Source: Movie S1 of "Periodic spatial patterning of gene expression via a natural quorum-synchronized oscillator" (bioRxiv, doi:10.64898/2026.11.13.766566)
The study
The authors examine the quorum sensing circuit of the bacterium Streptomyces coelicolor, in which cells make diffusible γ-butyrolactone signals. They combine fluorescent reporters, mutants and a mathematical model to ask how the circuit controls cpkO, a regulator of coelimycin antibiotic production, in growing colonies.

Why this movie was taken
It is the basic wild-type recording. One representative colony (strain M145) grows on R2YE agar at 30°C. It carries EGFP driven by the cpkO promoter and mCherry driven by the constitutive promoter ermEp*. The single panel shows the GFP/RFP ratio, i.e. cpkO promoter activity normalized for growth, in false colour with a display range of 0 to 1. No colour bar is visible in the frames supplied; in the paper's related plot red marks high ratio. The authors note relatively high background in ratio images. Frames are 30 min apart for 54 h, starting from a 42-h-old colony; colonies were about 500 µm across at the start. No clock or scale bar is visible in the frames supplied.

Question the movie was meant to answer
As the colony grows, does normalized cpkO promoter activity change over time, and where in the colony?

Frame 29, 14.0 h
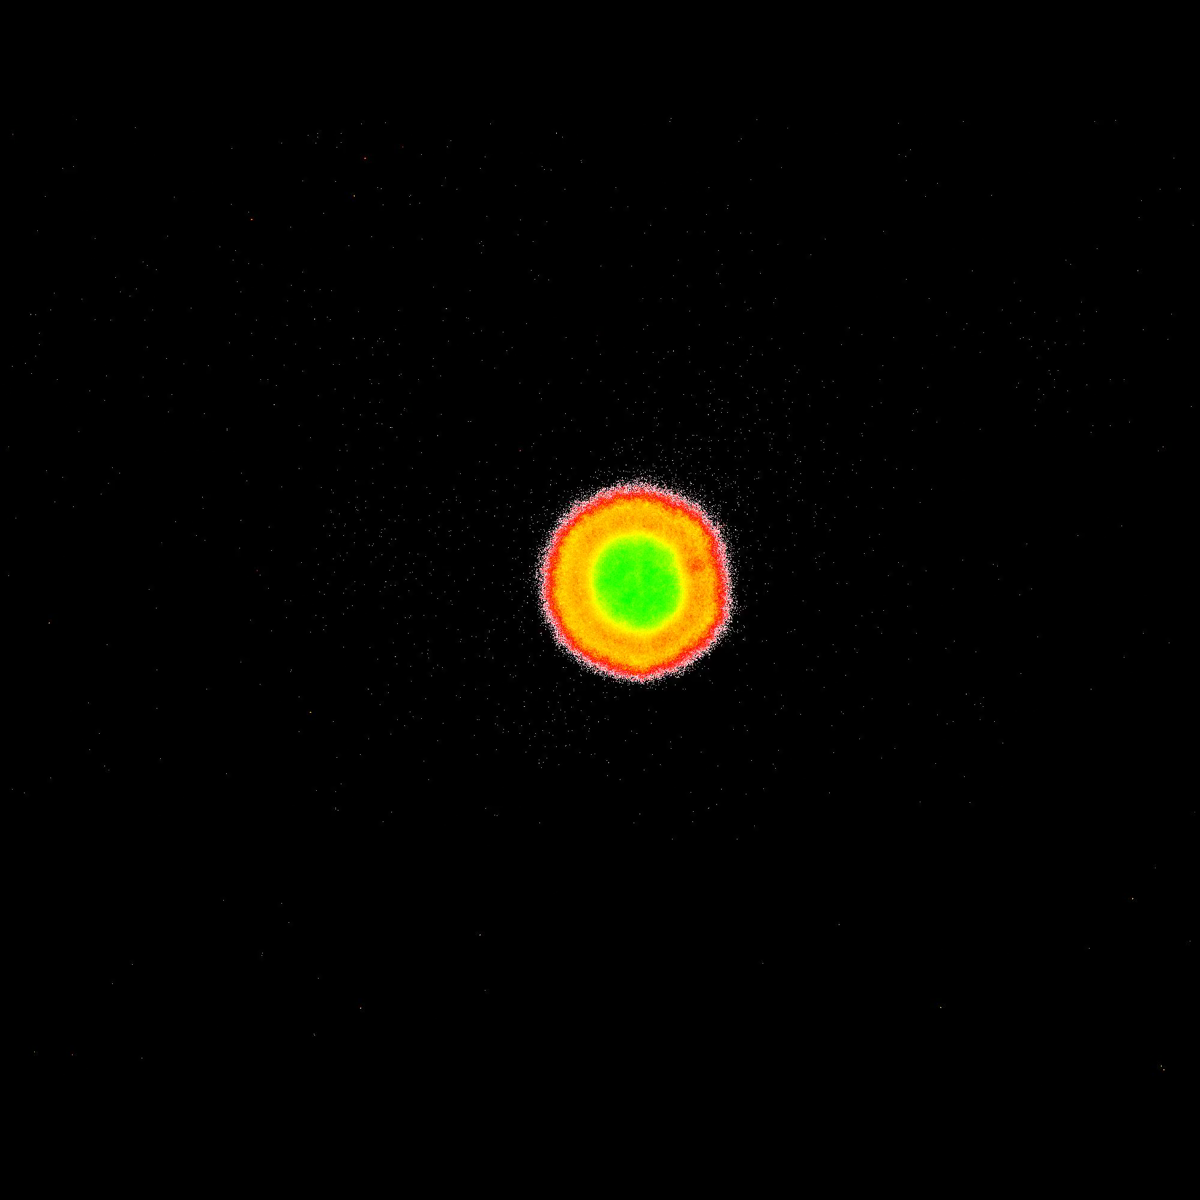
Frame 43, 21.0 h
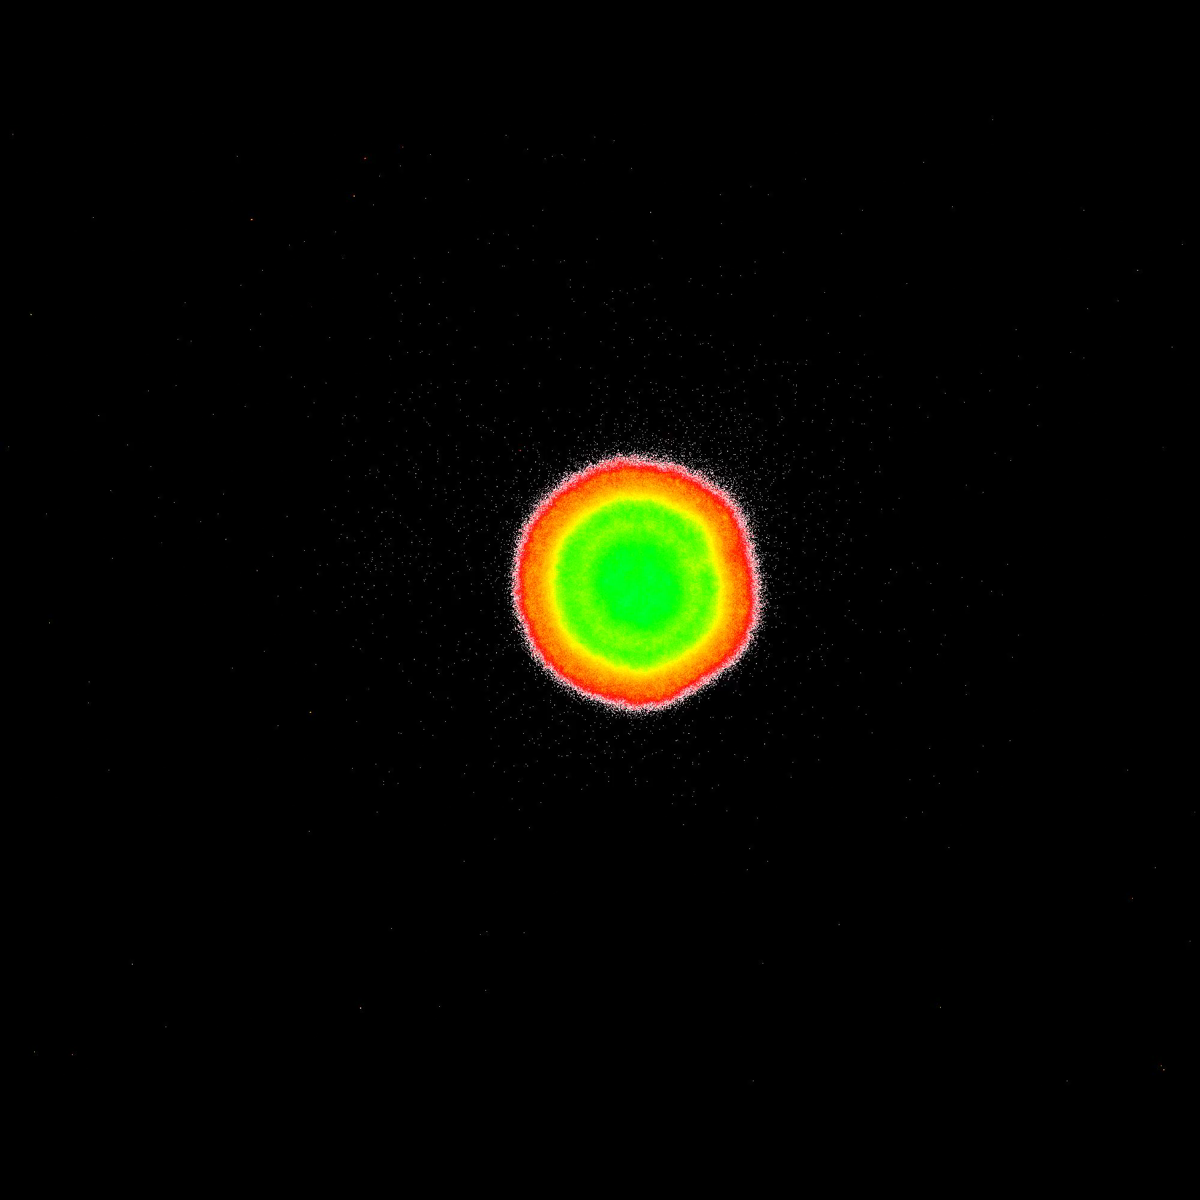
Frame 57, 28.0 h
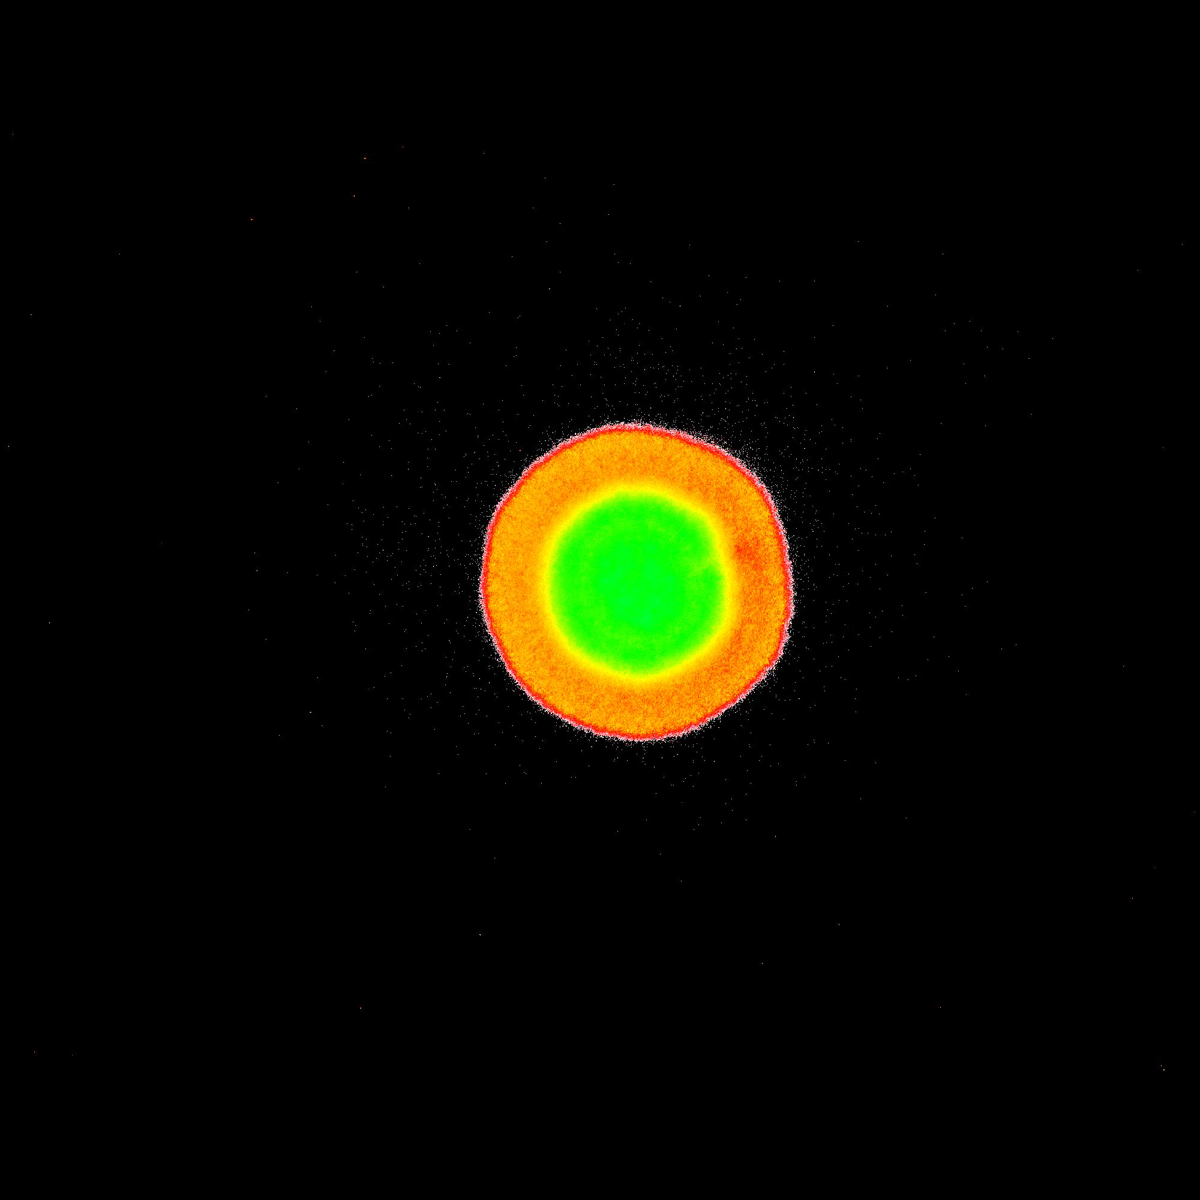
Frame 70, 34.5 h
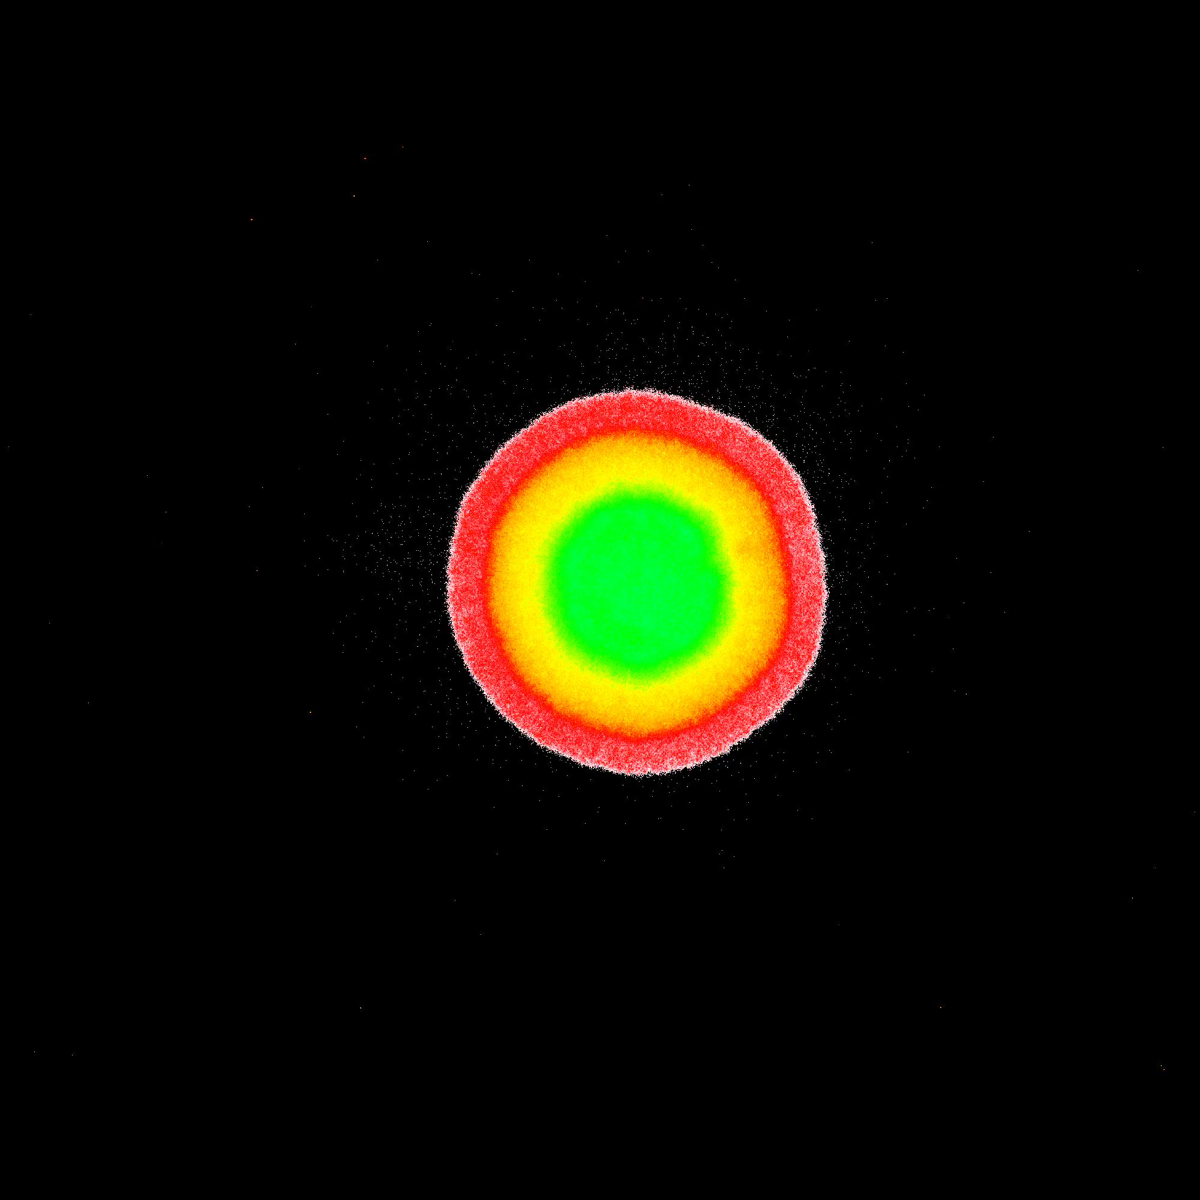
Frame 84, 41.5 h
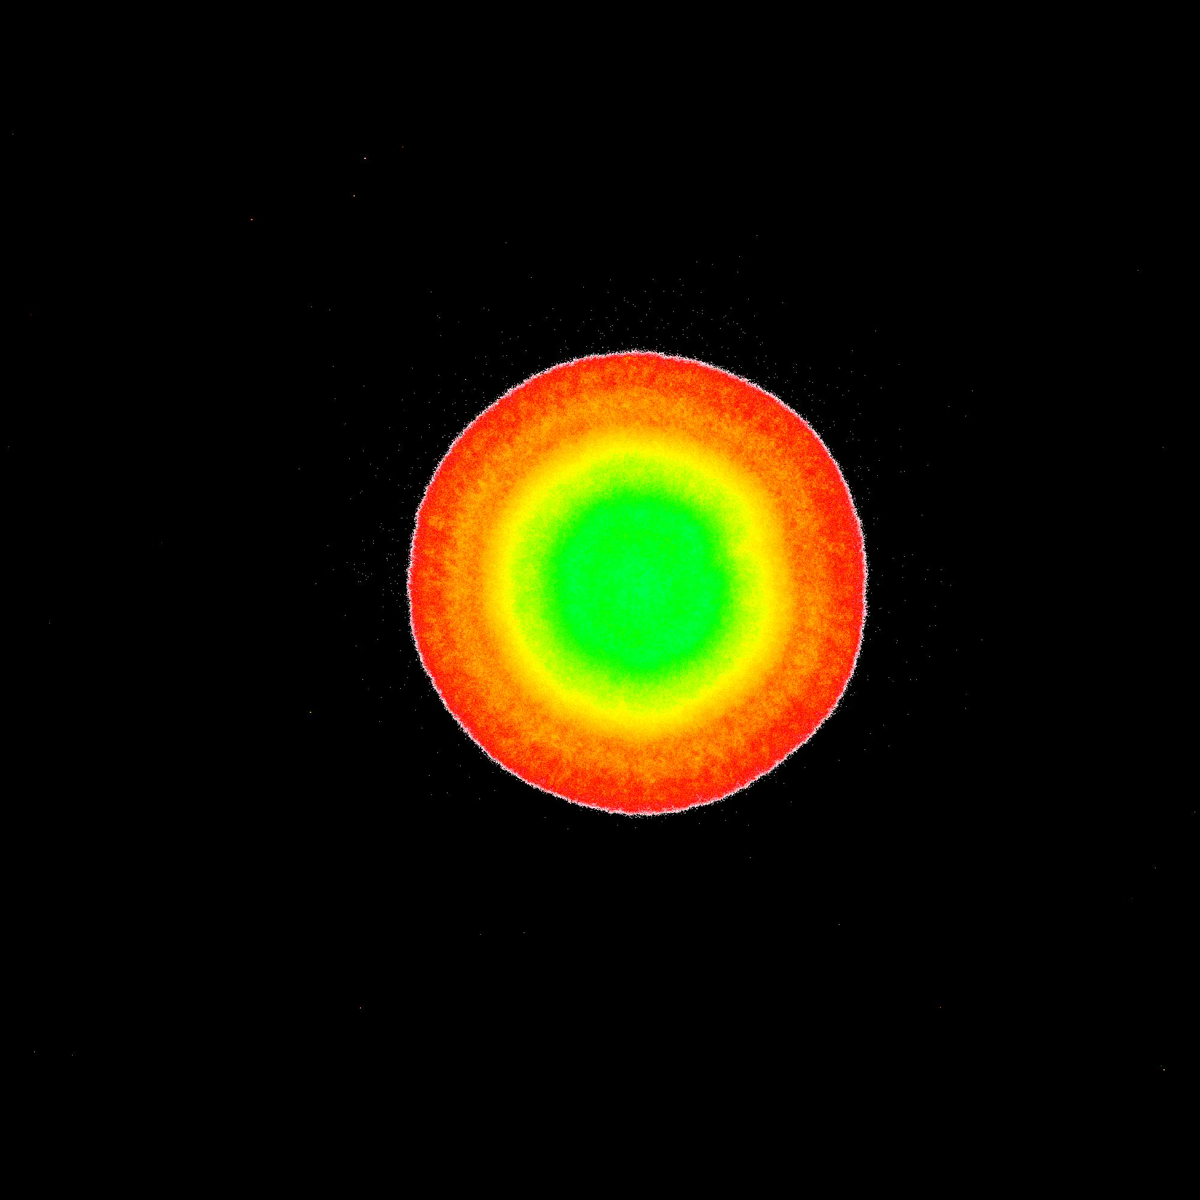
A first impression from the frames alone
Mycelium with nearly the same ratio splits into responding and non-responding zones, suggesting a hidden earlier commitment. Seen: around 15–16.5 h the annulus is almost uniform. By 18.5–21 h its inner part has dropped and its outer part has climbed, with a fairly sharp, circular boundary between them. The same happens again: the annulus is nearly uniform at 30.5 h, and by 32–33.5 h only the outer part rises. Each boundary lies near where the margin stood several hours before the split, during the preceding fall. Inference: the reporter does not reveal the state that decides the response. Mycelium that lived through a peak seems primed not to respond strongly again, while mycelium formed during the fall responds in full, so each cohort may respond strongly only once. A stored repressor, loss of SCB synthesis or receptor, or entry into a low-metabolism state could set this.

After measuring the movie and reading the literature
Colony ring boundary may reflect mycelial age
When a Streptomyces colony switches on an antibiotic-control gene near its edge, a circular boundary separates strongly and weakly responding growth, but in this one colony the growth inside is not fully silent, and its age or distance from the edge could explain the boundary without any stored one-time decision.

Limits first. There is one live colony, shown only as a ratio. No regulator was imaged and nothing was added to the inner zone, so cause is untested. Age, edge distance and memory of a previous peak cannot be separated here.

The first reader saw a nearly uniform annulus divide into responding and non-responding zones, twice. One of the two splits holds as described.

In the third rise the ratio is almost flat across r=105-160 px at 30.5 h; four hours later the outer strip has climbed by up to 0.88 scale units while r=105-130 has barely changed. Two radii with nearly equal values diverge by 0.78. The boundary is close to a circle.

In the second rise the flat annulus at 16 h spans r=54-82, whereas the rise later begins at r=91-97, then steep rim or uncolonised. Two radii inside that annulus do diverge by 0.51, but because the inner one falls faster; the fall had begun before 16 h.

In 4 of 4 rises the boundary lies where the margin stood 4.5-5.8 h before the trough, in mycelium 8.0-10.3 h old at the peak. That fits an age or edge-distance limit. It equally fits having lived through a peak. The scbA and scbR mutant kymographs show a margin-following high band without oscillation, so an edge zone needs no previous peak.

The inside is not fully silent. Of seven inner windows timed to rises, five turn slightly upward, one is flat and one keeps falling. The core follows 3 of 4 edge peaks, with lags growing from 1 to 3.5 h; lamp drift is not excluded as a contributor. Published raw EGFP re-brightens inside the boundary clearly in 1 of 3 wild-type replicates, weakly in another and not clearly in the third, over smooth mCherry; soft agar shows it too, clearest in replicate 2. The raw inner increment is smaller than the outer one, so the boundary is not merely stored mCherry. "Responds strongly only once" is therefore unproven, and complete silence inside is contradicted in this colony.

The source paper plots the boundaries and proposes that only cells entering signal-free ground reset. In the text I read it discusses neither the equal-ratio split nor the inner re-brightening. B. subtilis clock-and-wavefront rings and a bistable ScbA/ScbR model with hysteresis make the general idea familiar. What is left is a weak, delayed inner modulation that needs raw data to confirm.

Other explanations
1. Stored commitment: mycelium that lived through a peak keeps ScbR2 or stays QS-on. FOR: the circuit contains it and the authors' Fig. 1C resets only new, signal-free ground; the third-rise pair shows ratio alone does not predict response; simulated mycelium, once below 1, stays at or below 1.75 of 5.5 at 16 of 17 radii (one isolated 5.50 reading, unexplained, perhaps a stray point). AGAINST: inner mycelium modulates again in 5 of 7 windows; age predicts the same boundary; no regulator imaged. About 0.25; not excluded.
2. Fixed-width nutrient or oxygen zone: 43-44 px in 3 of 4 rises but 28 px in the first. Not separable from age; included in the favoured account.
3. Pure ratio artefact (equal EGFP rise hidden by mCherry). AGAINST: unequal raw increments (by eye). About 0.1.
4. Edge-rim optics or background division: contaminates the second rise, not the third-rise step at r=147-150. About 0.1.
5. Aerial mycelium: fuzzy bright-field zone at 30-36 h is of the same order, not measured. About 0.05.

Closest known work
Nearest: PMC11635021 (opened, passages), B. subtilis biofilm rings by a clock and wavefront; cells behind the front become dormant and keep their phase. Same: edge oscillation becomes rings, inner cells less responsive. Differs: nitrogen stress, no signalling; here the inside modulates weakly in one colony.
PMC2444045 (opened, passages): model of the ScbA/ScbR switch with bistability and hysteresis, a history-dependent state in this circuit. Differs: no colony, theory only.
PMC8262882 (opened, passages): spatial reporters in S. coelicolor, redZ at the periphery. Differs: no cpkO or repeated pulses in the passages read.
PMC7509427 and PMC7384680: abstract openings only.
Left as new: only the possible weak, delayed inner modulation, itself already visible in the source paper's S10 and S15.

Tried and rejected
Dating the boundary by matching its angular shape to past margins: outline shape persists, so it cannot discriminate. Automatic minimum/maximum detection per radius failed at most radii and was replaced by windowed slopes; windows were chosen after seeing the traces. Twelve-sector agreement is not independent evidence, since lamp drift is shared. Published kymographs could only be read by eye. Soft agar by eye was not good enough to test whether boundary age stretches with the 14 h period, the test that would separate age from memory.

